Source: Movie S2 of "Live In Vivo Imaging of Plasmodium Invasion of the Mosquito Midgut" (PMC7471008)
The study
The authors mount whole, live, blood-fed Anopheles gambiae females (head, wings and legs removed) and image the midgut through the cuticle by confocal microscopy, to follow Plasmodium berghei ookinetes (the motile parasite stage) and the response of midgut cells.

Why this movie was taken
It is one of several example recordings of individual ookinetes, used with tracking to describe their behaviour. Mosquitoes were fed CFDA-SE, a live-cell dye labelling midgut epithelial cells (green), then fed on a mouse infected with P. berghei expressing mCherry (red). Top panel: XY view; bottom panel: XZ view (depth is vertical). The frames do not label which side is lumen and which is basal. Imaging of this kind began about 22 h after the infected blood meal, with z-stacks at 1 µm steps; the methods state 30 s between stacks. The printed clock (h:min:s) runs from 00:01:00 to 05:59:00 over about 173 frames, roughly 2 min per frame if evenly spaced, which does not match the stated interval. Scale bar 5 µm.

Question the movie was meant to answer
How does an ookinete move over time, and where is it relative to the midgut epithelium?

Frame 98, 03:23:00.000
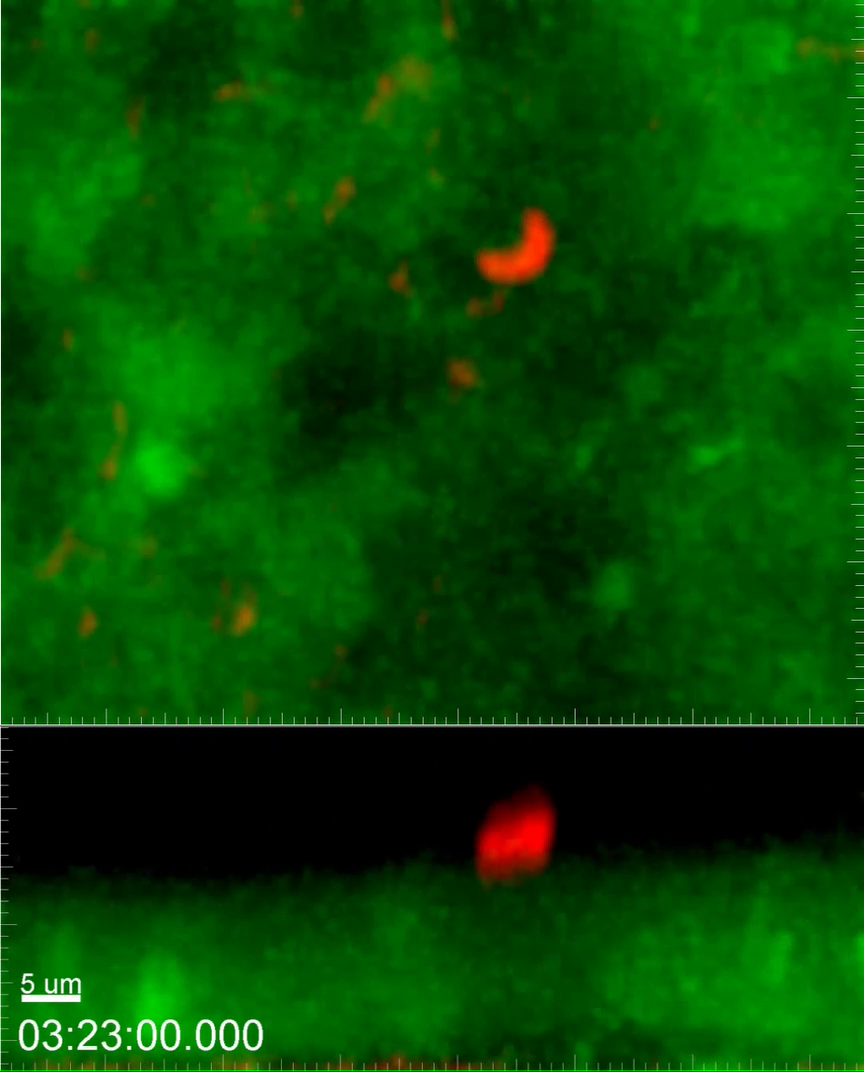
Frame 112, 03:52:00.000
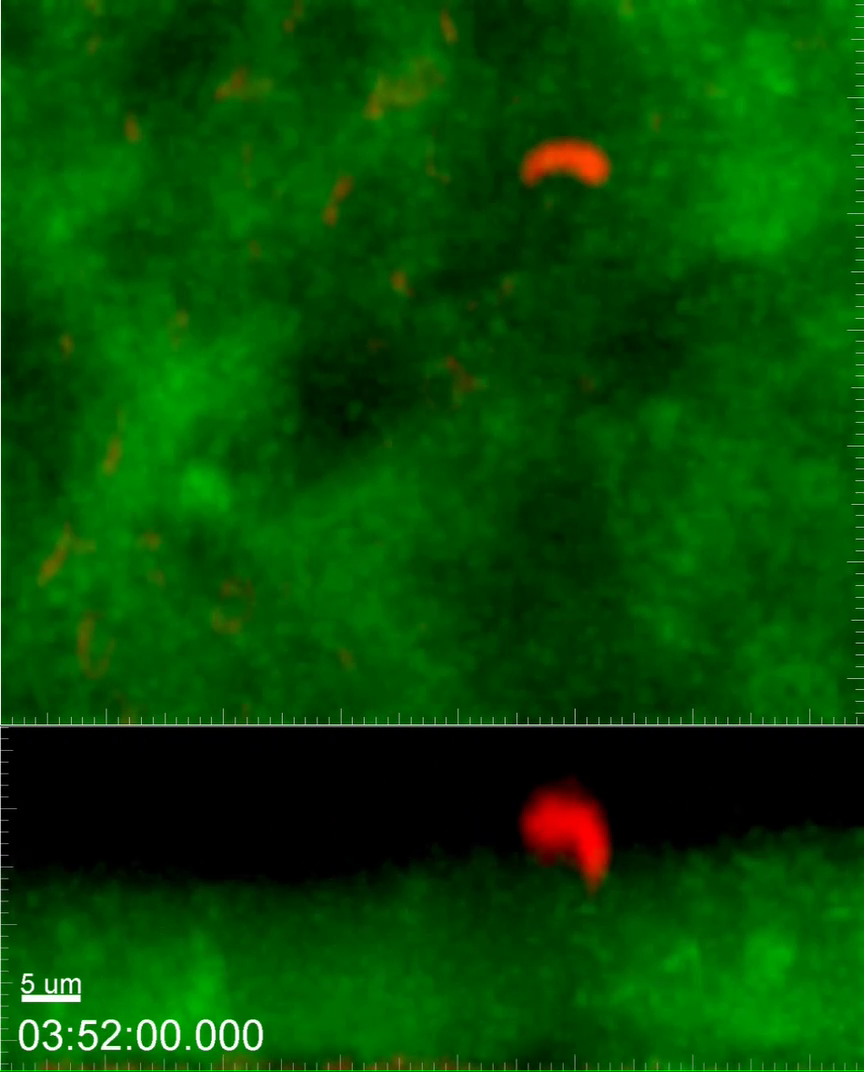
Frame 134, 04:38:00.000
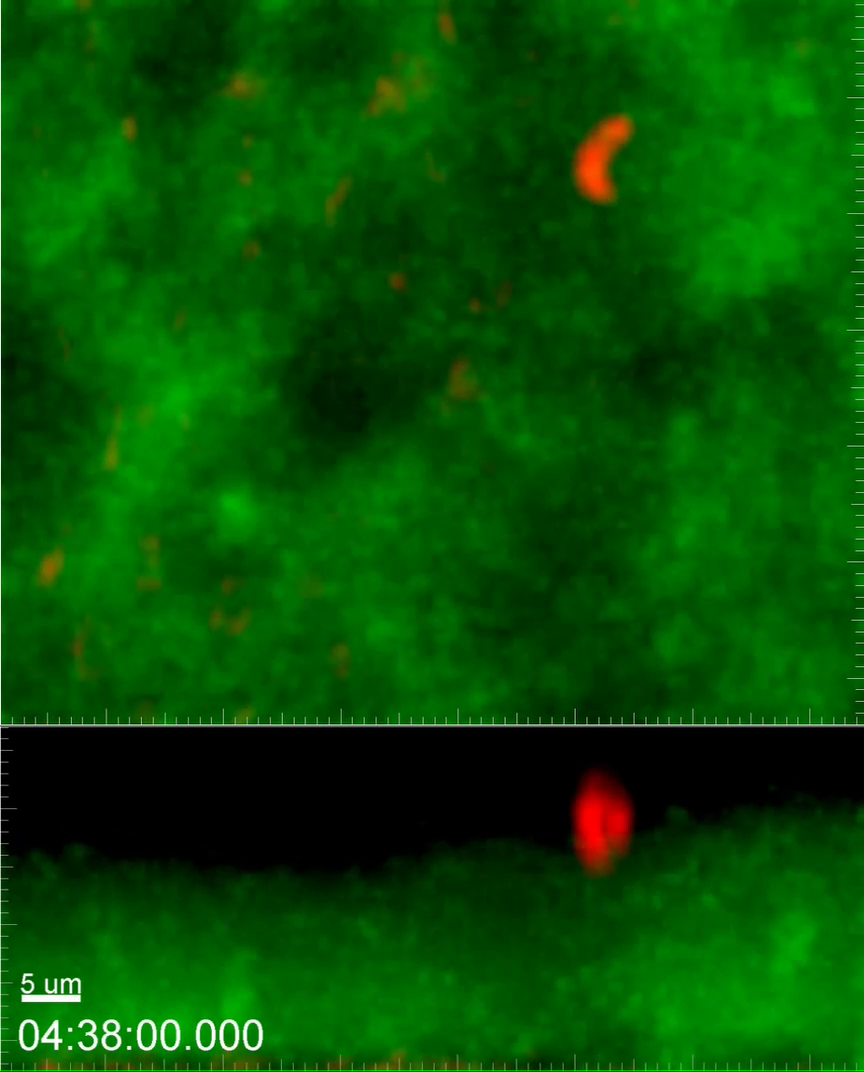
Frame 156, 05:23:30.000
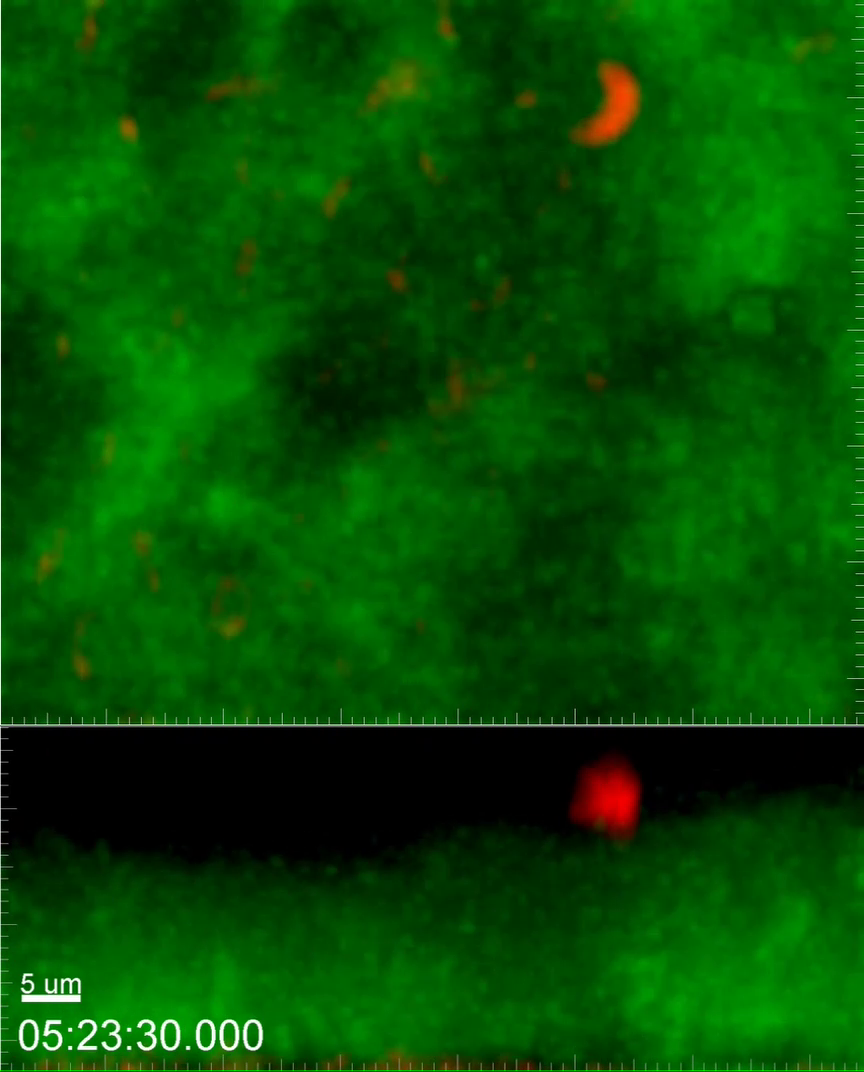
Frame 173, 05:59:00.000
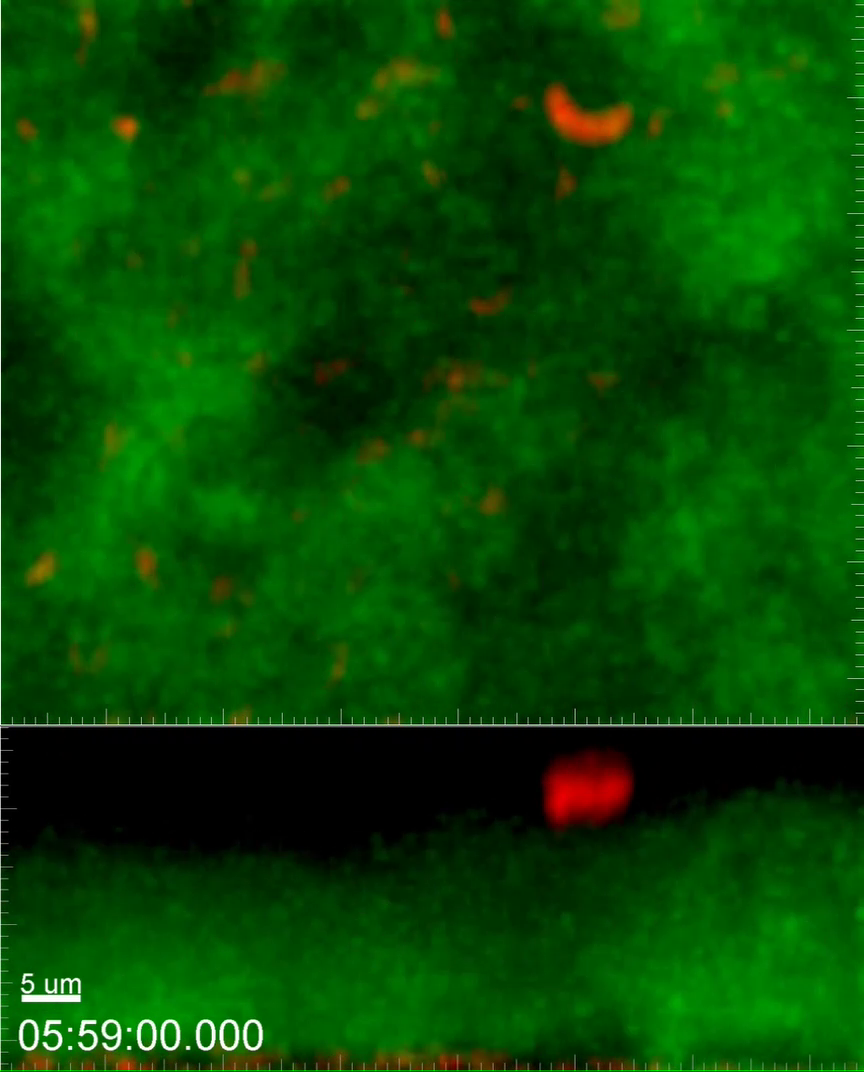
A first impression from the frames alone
The ookinete rolls over about its long axis, then still turns clockwise although its crescent is flipped. Seen: the crescent opens to one side at 04:38. At 04:46 and 04:56 it is a short rod from above but stands tall in depth, with two prongs pointing toward the epithelium. By 05:07 it opens to the opposite side, with little change in long-axis direction. Later it turns slowly clockwise (05:36-05:59), the same sense as before. Inference: a rigid crescent that keeps its leading end should reverse its circling after such a flip. Either the gliding polarity switched ends, the late swing is passive, or the circling sense is set by a gripping point rather than by body curvature. The concave side passed through the epithelium-facing position, so the roll has a measurable handedness. It could be one slow half-turn of the corkscrew motion that ookinetes show in gels, normally suppressed while one flank is held to a surface.

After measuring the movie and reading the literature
A malaria parasite rolls over, then stops circling
One banana-shaped malaria parasite that had circled clockwise on the mosquito gut for hours stalled, rolled over about its long axis with both tips toward the gut wall, and afterwards crept, rocked and made one late backward swing instead of resuming its circles.

An ookinete is a rigid crescent that usually travels in helices in gel and circles on the gut surface. I followed one that circled for nearly four hours, so everything below is one cell and one roll. What the mechanism claim most needs cannot be tested here: an apical marker, the z-stacks, and a view of lumen flow.

Over frames 2-109 its concave side turned clockwise in 83-97% of steps, and the body moved along the arc in proportion. Because frames are about two minutes apart and ookinetes can circle in that time, I tested for a wagon-wheel illusion. Intervals are 120 s with every sixth 150 s; the longer steps fit slow clockwise motion and exclude fast motion either way.

Circling then died away, and the forward end dipped toward the epithelium at frames 110-126. Between frames 134 and 145 the crescent opened right, became a straight rod from above for about fifteen minutes with two prongs toward the epithelium, and reopened left, while the long axis changed little until the end. This half of the observation is confirmed.

The second half is weaker. A rigid crescent that keeps its leading end should circle the other way after such a flip. It circled neither way. It crept 3.9 um toward its original leading end with no net turn, rocked, then swung 76 degrees clockwise, 40 of them in one step. In that swing the body moved back along its arc and neither tip stayed fixed. So continued clockwise turning rests on one backward swing. The creep argues against a polarity switch at the roll; back-slip, lumen flow, rocking or brief reverse gliding could explain the swing.

Some measurements do not help my reading. End width and brightness are inconsistent around the roll. The creep did not turn in the expected sense. The cell sat as high above the surface before the roll as after it, so height does not show that it came loose then.

No other testable movie shows a completed roll (0 of 2). One ookinete adopts the prongs-down posture without flipping (Movie 3). Another reverses its opening by pitching over, then turns on slowly in the same sense (Movie 1), which swaps the ends and needs no polarity change.

The source paper mentions circling and cites stationary rotation; I found no rollover in the passages returned. Helical ookinete motion already implies rolling, and related parasites switch gliding modes and move back and forth. What remains new is one in-place half-roll on live gut with a long dwell.

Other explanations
1) In-plane half-turn between samples: about 0.03; contradicted by the rod and prong frames. 2) Pitch-over through vertical, as in Movie 1, which exchanges ends and needs no reversal: about 0.04; here the rod keeps its length from above and both prongs reach similar depths. 3) Gliding polarity switched: about 0.2, for the late swing only. Displacement at f166-173 is toward the old trailing end, but this is 1 event of about 15 min, preceded by forward movement. 4) Circling about a fixed gripping point: about 0.1; neither tip is a pivot (3.0 and 4.1 um moved in f166-173). A grip elsewhere on the body is not excluded. 5) Rotation of surrounding material: tissue translation is <=0.1 um/frame late and no tissue rotation is visible, but rotation was not measured and lumen debris was not tracked, so lumen flow stays open. 6) Wagon-wheel artefact in the earlier clockwise sense: excluded by a check. 7) Late swing as continued rocking: not excluded; earlier post-roll steps reach 24 deg either way.

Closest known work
Nearest: PMC4286792 (opened, passages). P. berghei ookinetes in Matrigel move in mainly left-handed helices (80%), period 1.6 min, radius 2.2 um; chiral motion also seen in midgut (n=4). Same: species, radius scale, and helical travel implies rolling. Different: continuous helices, not one in-place half-roll with a dwell. PMC7471008 (opened, passages): circling, and it cites stationary rotation from its ref 7, which I did not find or open; that paper could already contain such rolls. PMC11631758 (opened, passages): Toxoplasma mode switching, back-and-forth and rolling gliding; different organism, ookinetes left for future work. PMC3402405 (opened, passages): helical ookinete gliding lost without IMC1h; sporozoites circle mostly counter-clockwise (75%). PMC3906025 (search abstract only): corkscrew paths in 3D in Toxoplasma. Left as new: one in-place half-roll on live midgut with a dwell of about 15 min, both tips toward the epithelium.

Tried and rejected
Wagon-wheel aliasing: suspected because Movie 1, sampled every 30 s, shows about 90 deg CCW per frame; excluded by the 120/150 s steps. A fixed circling sense: on screen Movies 2 and 3 turn CW and Movie 1 CCW (30 of 31 scored steps), and the viewing side is unknown, so absolute handedness cannot be given. Intrinsic end marker: width and brightness are weak and inconsistent around the roll; in Movie 1 width does not separate the ends (+0.06 +/-0.03 and -0.05 +/-0.04). Height as evidence of loosening: rejected, equally high before the roll. Movie 1 as a direct repeat: rejected on XZ inspection.

